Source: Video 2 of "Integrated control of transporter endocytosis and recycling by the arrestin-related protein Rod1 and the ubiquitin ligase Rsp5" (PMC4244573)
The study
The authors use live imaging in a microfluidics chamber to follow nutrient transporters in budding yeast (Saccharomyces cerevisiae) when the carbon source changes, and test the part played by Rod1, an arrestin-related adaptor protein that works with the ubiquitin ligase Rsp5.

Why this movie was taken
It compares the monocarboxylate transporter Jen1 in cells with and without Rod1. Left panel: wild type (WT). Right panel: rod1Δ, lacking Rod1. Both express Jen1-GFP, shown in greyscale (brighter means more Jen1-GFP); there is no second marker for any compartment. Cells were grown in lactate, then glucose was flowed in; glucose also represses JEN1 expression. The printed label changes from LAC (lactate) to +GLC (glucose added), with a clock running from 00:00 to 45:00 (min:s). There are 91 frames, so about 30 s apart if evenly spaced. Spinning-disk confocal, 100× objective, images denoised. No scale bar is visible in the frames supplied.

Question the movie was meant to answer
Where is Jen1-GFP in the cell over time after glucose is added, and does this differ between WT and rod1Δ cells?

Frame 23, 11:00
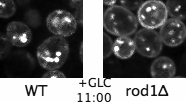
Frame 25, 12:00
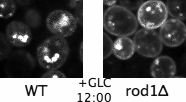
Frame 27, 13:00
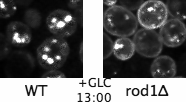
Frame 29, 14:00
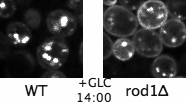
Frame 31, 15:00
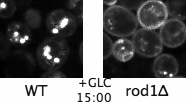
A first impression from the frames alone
A rod1Δ cell loses its outline and its internal Jen1 alternates repeatedly between compact bodies and a grainy haze. Seen: one compact mass or a few bodies near 11:00-14:00, grainy patches by 15:00 and mostly haze at 16:30-18:00, bright bodies at 20:30-24:00, haze at 26:00, a bright group at 27:00, haze at 29:30-30:30, strong spots at 33:00-41:00, haze at 42:00, spots again at 43:30 and one intense body at 45:00. The outline falls to about a third of its early level while larger neighbours keep theirs. Inference: Jen1 may be trapped in a cycle of compartment formation and dispersal (fission into small carriers, or recycling that does not restore the rim) because it enters without Rod1 but is not committed to degradation. Its small size and early spots hint at an age- or load-dependent route using another adaptor. The cell turning or moving through focus is the main alternative, since its outline also softens.

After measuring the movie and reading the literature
Mutant yeast cell's internal transporter spots blink irregularly
In one small yeast cell lacking Rod1, bright internal spots of the transporter Jen1 come and go irregularly for half an hour while the outline fades; the pattern is most likely a few moving spots crossing a single focal plane, though no depth images exist to prove it.

When yeast meet glucose they take the lactate transporter Jen1 off the surface. Without Rod1, Jen1 still enters, but the paper says it is not sent to the vacuole and goes back to the rim. The first reader saw one small rod1Δ cell that seemed to break this: a fading rim and internal Jen1 swinging between bodies and haze.

No z-stack, vacuole dye or marker exists for this cell, so what happens to a spot when it vanishes cannot be seen directly.

Seen: spots blink. Contrast runs 183, 37, 185, 194, 65 in frames 33-37, with 15 large jumps in all. There is no rhythm (p=0.68), and many 'haze' frames still hold a weak spot. The persistence is particular to this cell: spots in 71% of late frames, against 10% in the top cell and none in four others.

Do the bodies dissolve or move? In 0 of 15 jumps does the interior mean rise as spots vanish. The dim quarter of the cell rises in 7 of 15, on average by -2.3 (SE 3.0), where in-plane dispersal should add 7 to 17 levels. That is against frequent dispersal, but a few events (frames 34, 35, 41, 59) do rise, and zero-spot frames are slightly hazier. Carriers leaving the plane would escape this test. The rim does not dip at the jumps, so focus flicker of the whole cell is not the cause. Movement of a few organelles through one plane, perhaps with ordinary TGN turnover (PMC10361720), fits best.

The rim falls to 0.34 of its start. That is not unique: the bottom neighbour falls to 0.36 and the right one to 0.49; top keeps 0.85. The small cell's edge blurs after frame 57-64, so late values are unreliable, yet at frames 24-40 it was sharp and already at 0.69. Real uptake, bleaching and drift cannot be separated.

In Video 7, 2 of 13 tracked rod1Δ cells blink in a similar way, one with half its rim lost. Smaller cells tend that way but not significantly (p=0.07-0.09).

The same cell is in Fig 1D, unremarked; late TGN-held Jen1 in rod1Δ is plotted as an average (Fig 4-supp 5). Verdict: the proposed cycle is not supported and is mostly a single-plane sampling effect. Cell-to-cell variation in how long Jen1 stays inside is real in these few cells; its cause is untested.

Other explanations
1. Repeated dispersal and re-formation of bodies: about 12% as main cause. For: dim-quartile rises at frames 34, 35, 41, 59 and grainy patches. Against: 0 of 15 events with a rising mean, mean haze change -2.3, no period. A final test needs z-stacks.
2. Cargo turnover by TGN/endosome maturation (bodies arise and vanish individually): about 15% as main cause, more as contributor. For: TGN cisternae mature in under about 1 min (PMC10361720); the source paper notes fast TGN mobility. Untested here (no marker). It would also lower the mean if carriers leave the plane or reach the surface, so a check does not separate it from movement.
3. Age-, size- or load-dependent adaptor route: under 10%. Video 7: radius against rim retention rho=0.49, p=0.086; against late spot contrast rho=-0.51, p=0.074, n=13. Not significant; some contours end on defocused cells; the lowest retention (0.28) is a large cell. No adaptor mutant exists in these films.
4. Whole-cell or field focus flicker as cause of the blinking: rejected; rim unchanged at the jumps and neighbours do not blink together. Slow drift remains a cause of edge blur; Video 7 cell B repeatedly switches between filled disc and ring.
5. Denoising: may make the grain, not bodies lasting several frames. Untested, no raw data.

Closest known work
PMC4244573 (opened, source): nearest. Same cell, strain and treatment; reports transient puncta, Jen1 in the TGN to 30 min in rod1Δ, and recycling. Left as new: only that single cells differ in how long bright bodies persist (to 45 min) and that one such cell's rim faded. PMC10361720 (passages opened): 4D imaging, yeast TGN sub-compartments that appear and disappear within about a minute with endocytic cargo; same kind of dynamics, different cargo, no rod1Δ. PMC9491851 (passages opened): nutrient transporters recycle from endosomes bypassing the Golgi; Mup1, not Jen1. Listed only, not opened: PMC9398028 (Rod1 and 2DG), PMC11451990 (more endocytic initiation lipids and cargo in daughter cells).

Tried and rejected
First contour fit drifted onto neighbours and was discarded. Six hand-picked drop-outs were replaced by all 15 jumps over 60 levels; the stricter rule of a one-frame minimum gives only 3 events (frames 34, 71, 89), with dim quartile +10, -3, +1 and mean -22, -2, -1, so those alone decide nothing. A first attempt at this test failed on a syntax error. Periodicity rejected. Size dependence not significant. The injected-dispersal test uses an assumed retained fraction and clipped spots.

